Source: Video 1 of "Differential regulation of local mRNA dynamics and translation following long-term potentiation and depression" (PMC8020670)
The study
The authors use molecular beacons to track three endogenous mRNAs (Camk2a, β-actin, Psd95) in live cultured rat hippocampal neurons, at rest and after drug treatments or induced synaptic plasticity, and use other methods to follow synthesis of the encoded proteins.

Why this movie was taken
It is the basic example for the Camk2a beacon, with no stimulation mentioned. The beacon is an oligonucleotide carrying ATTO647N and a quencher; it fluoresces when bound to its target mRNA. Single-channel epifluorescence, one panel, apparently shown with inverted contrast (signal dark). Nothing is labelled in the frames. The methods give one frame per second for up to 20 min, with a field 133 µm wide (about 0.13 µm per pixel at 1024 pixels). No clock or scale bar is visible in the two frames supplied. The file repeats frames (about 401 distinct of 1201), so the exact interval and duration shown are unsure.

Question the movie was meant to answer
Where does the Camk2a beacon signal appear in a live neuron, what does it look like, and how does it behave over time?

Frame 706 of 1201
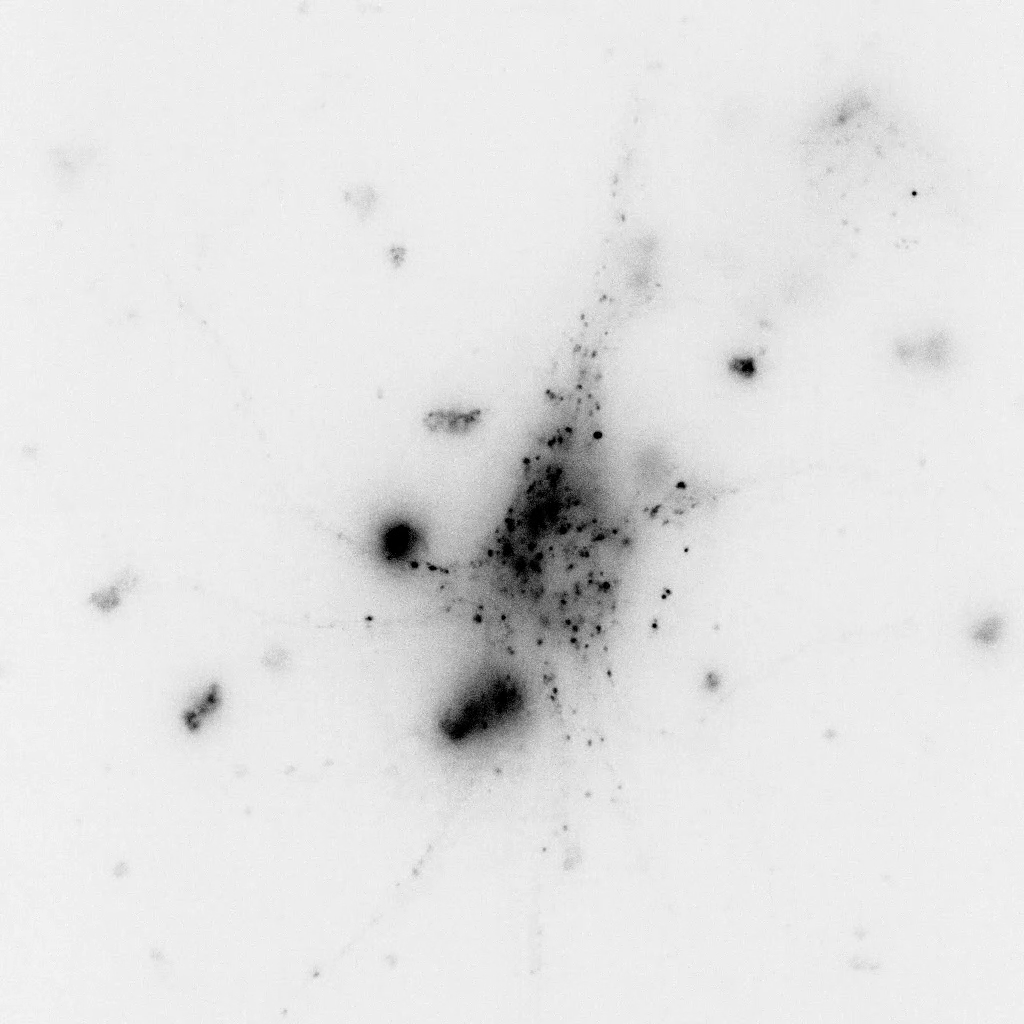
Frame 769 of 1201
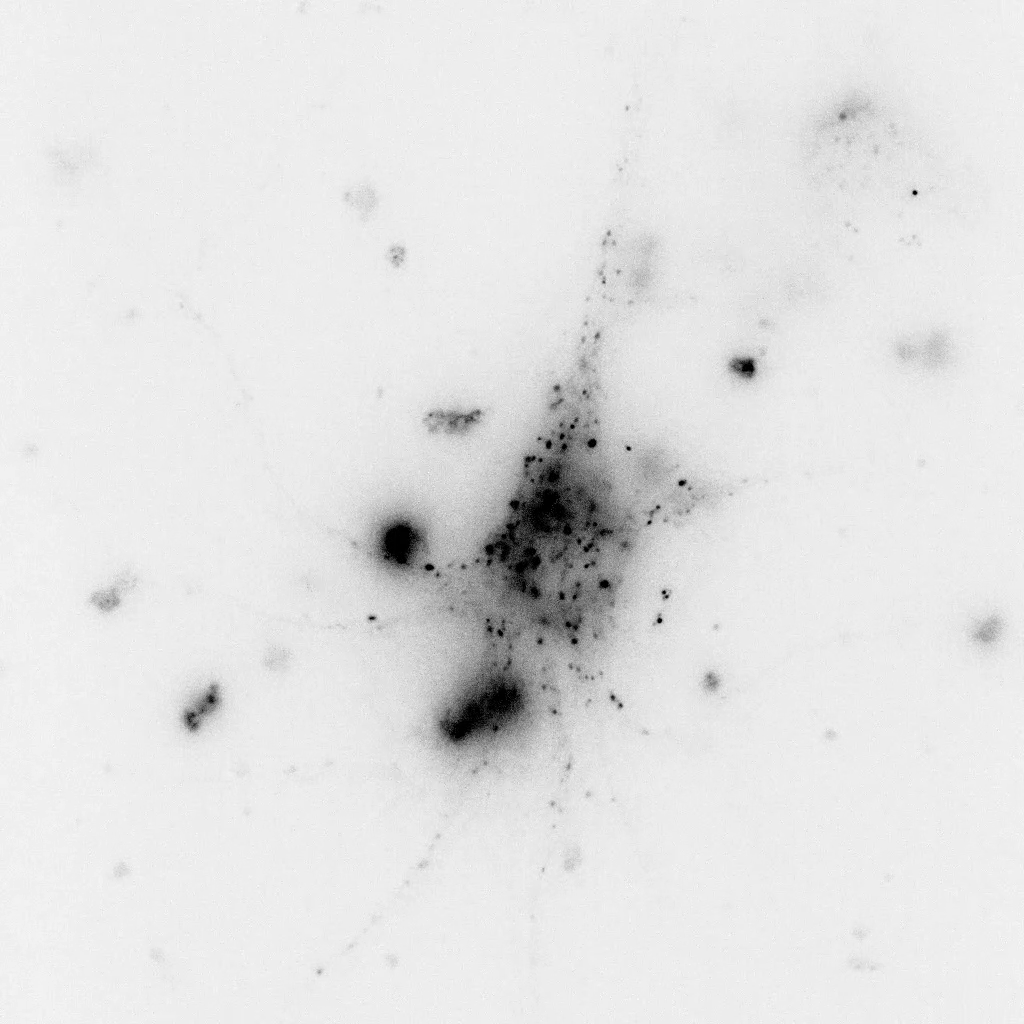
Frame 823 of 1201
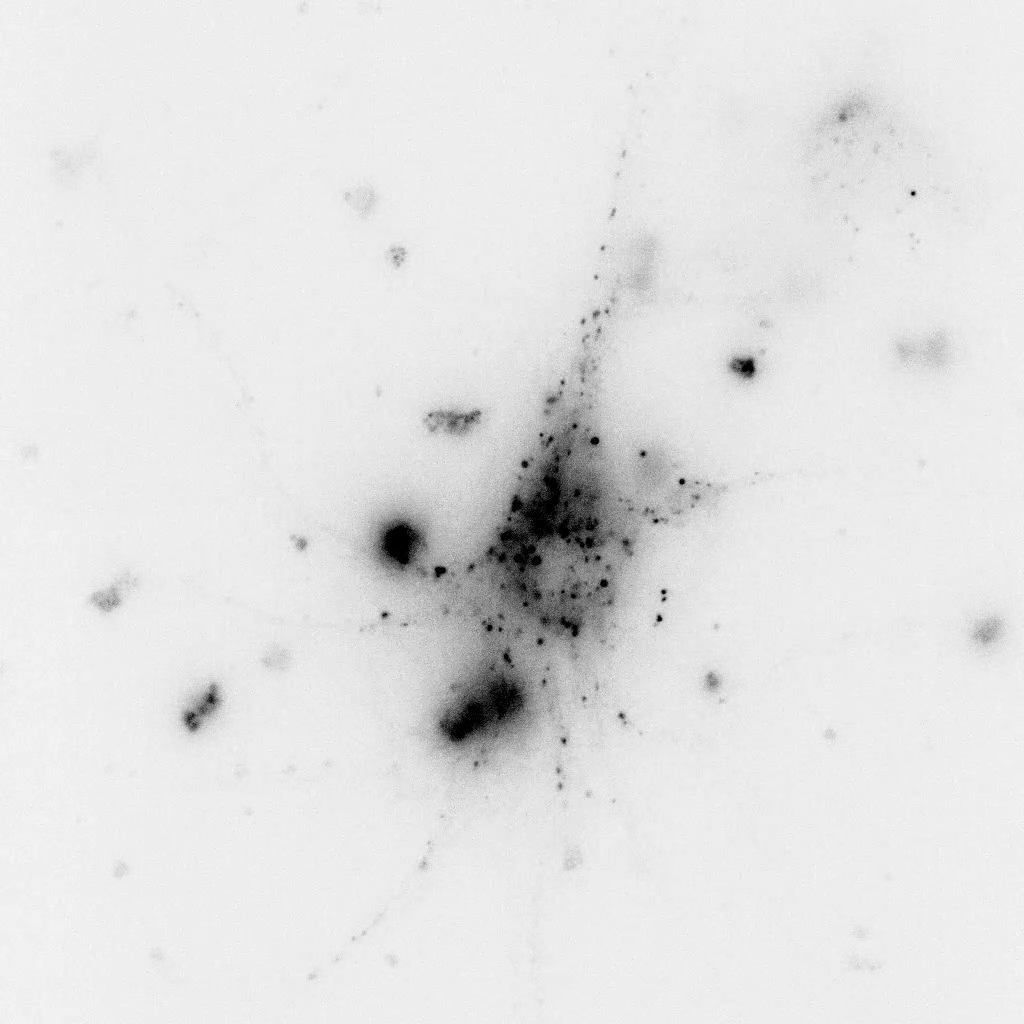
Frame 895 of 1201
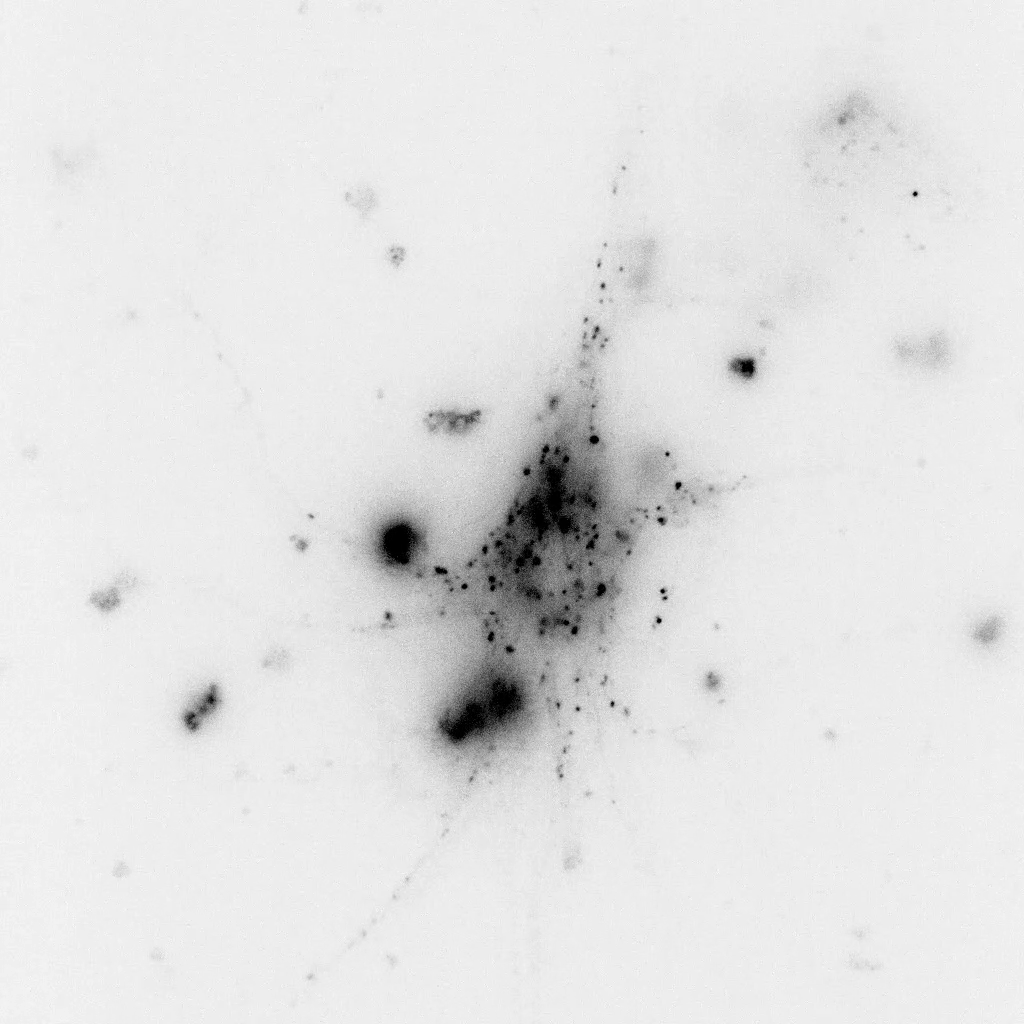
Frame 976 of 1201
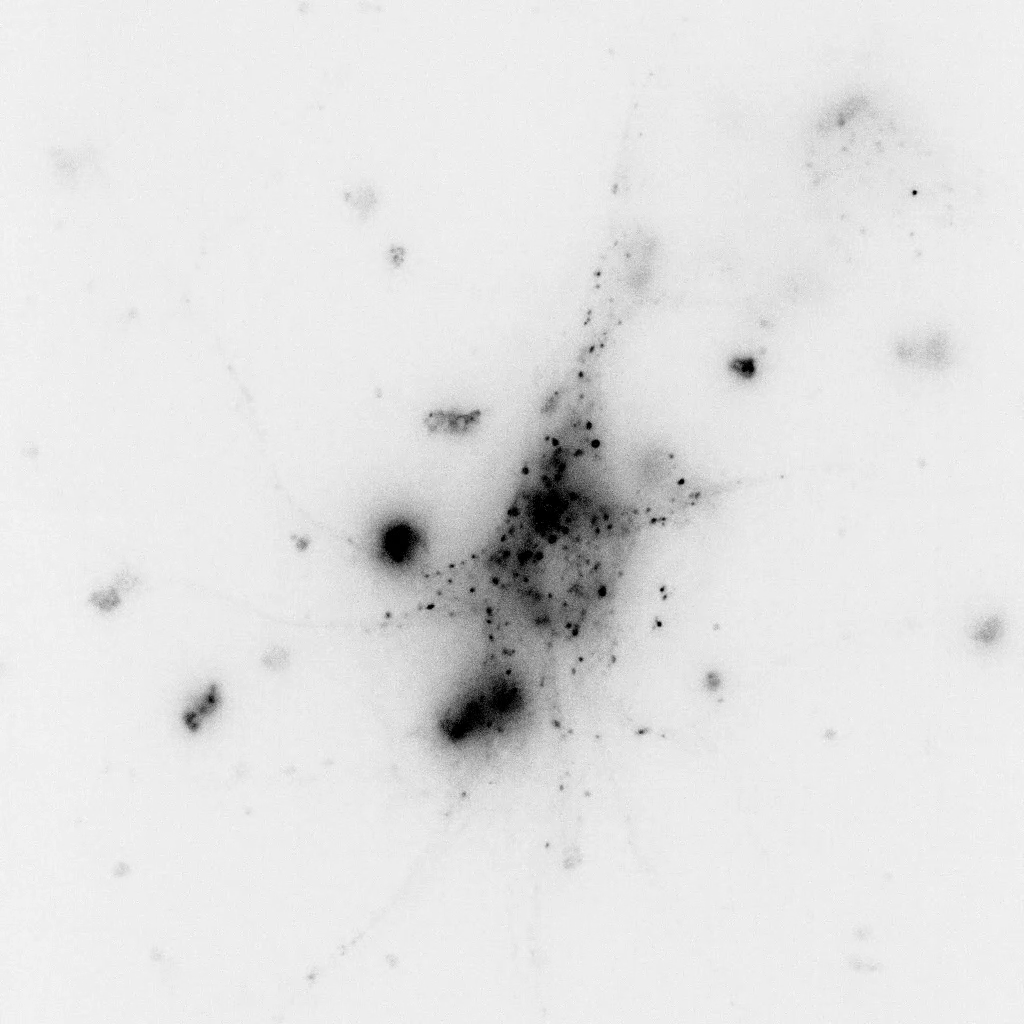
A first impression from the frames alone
A granule seems to pass from the row to the dendrite's flank along a neurite that skirts the soma without entering it. Seen: the far spot of the row disappears, and a similar spot is then beside the main dendrite's base by frames 721-755. It steps away and stays near there for hundreds of frames. The row has no visible link to the soma. Inference: the row may lie in a neurite passing by, such as an axon or another cell's process, rather than in a dendrite of this neuron. Camk2a beacon signal in an axon or foreign process would be notable, because the transcript is mainly known as somatodendritic in excitatory neurons. The short gap in tracking leaves identity uncertain.

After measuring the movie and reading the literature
A bright probe granule bypasses the cell body
In one neuron, one very bright Camk2a-probe granule appears to travel along a thin path beside the cell body, past one of its branches to the flank of another, but the movie cannot say whose fibre this is or whether the granule is RNA or a vesicle holding probe.

In one resting neuron, a short line of about four very bright Camk2a-beacon granules lies just off the soma. The first reader saw its end granule vanish and a similar one appear beside the main dendrite. Both sightings are confirmed. The granule waits until frame 706, is dim and further along at 709, is not seen in three images while it would cross the right-hand process, and a similar spot is on the far side at 721. That corridor was empty in the 240 images before, and no other bright granule in the searched window was lost. I take them as one particle at about 90%: one event, one neuron. Against it: the blank images, the dimming, and a hidden pace (22-24 px/image) at or slightly above the visible steps (17-22).

Afterwards it pauses and reverses on one line, works back toward the process, dims near 1108-1114 and is lost near 1138. If each image is 3 s, the crossing runs at about 1 um/s, the paper's value for Camk2a in dendrites and above that published for axonal beta-actin mRNA.

Whose fibre it is was not tested, and cannot be without a stain or a fill. The row meets a stub of this soma at its lower end, and a bright doublet once moved onto that junction and back, so the reader's "no visible link" is too strong. Yet no granule passed between soma and row in 401 images, and 85% of row detections are very bright against 0.4-11.5% elsewhere. That figure repeats about four granules, so it is a hint only. The mean image shows no shaft. A thin process separate from the one it crosses is the better reading, at about 60%; own fine branch, own axon, foreign neurite and glia all remain.

The cargo is also untested. Beacons entered by lipid transfection, and the authors warn of aggregation in vesicles with long incubation; a review describes endolysosomal build-up. The GFP control lacks long tracks but uses another dye and scaling. The same arrangement was not found in the other movies; only two of the five could fairly be judged.

In the passages read, the paper does not mention this path and tracks hand-drawn dendrites without an axon marker. Axonal mRNA motion is known for beta-actin and Camk2a is listed in an axon translatome. What is left as new is a single real, unexplained passage. MAP2, axon-initial-segment and GFAP stains with a lysosome dye and smFISH on the same cell would decide it.

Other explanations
1) Two different particles, about 10%. For: 3 blank images, dim frame 709, region x<655 not searched. Against: 240 empty images, 1 bright loss and 1 bright gain, compatible pace. 2) The row is a fine branch of this neuron, about 45%. For: contact with the soma stub, doublet excursion, dendrite-like speed. Against: 0 granules seen to pass soma-row in 401 images, although dim ones shuttle soma-stub. 3) The granule entered the right process and left by a side branch, about 25%. For: 3 blank images inside that process, a bright static spot that could hide it, and later return to its edge. Against: no new spot above DoG 66 there. 4) Beacon in endosomes/lysosomes or aggregates, about 50%, compatible with any fibre. For: lipid transfection and the authors' warning of vesicular aggregation, review, all-bright row. Against: no long tracks with the GFP probe; imaging was meant to avoid late time points. 5) Drift, splice or codec artefact, <3% for the event; the codec may explain the dimness at 709.

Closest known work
PMC8020670 (source, opened): this movie, same two-way stop-and-go motion and speed; path not mentioned. PMC9804286 (opened at passages): beta-actin mRNA filmed in hippocampal axons at 0.22 and 0.6 um/s, dendrites 1.04 um/s; our one granule is nearer the dendritic value, which counts against the axonal reading. PMC6924958 (opened at one hit): Camk2a listed in an axon translatome table, so axonal Camk2a mRNA is not new in itself. PMC12700706 (opened at passages): Camk2a neuropil puncta of varied size, fixed tissue. PMC7702005 (opened at passages): beacons gather in late endosomes/lysosomes. Not opened: PMC5428799, PMC8639352, PMC3718819. Left as new: only this one described passage.

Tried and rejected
Mean projection for a shaft: none visible between granules, against a clear neurite. Flux before/after (about 3,000-4,100 vs 3,700) agrees but is clipped, so weak. Fits at 640-655 and 715-718 are fits to noise or glow; ignored. First corridor threshold (>12) caught noise; >40 used instead. Debris registration gave isolated x-offsets of 2.7 and 1.7 px at frames 301 and 601, unexplained but far from the event; <=0.15 px at 697-724. Kymographs of both stub arms: no soma-row through traffic. Transient count in movie 3 is noise.

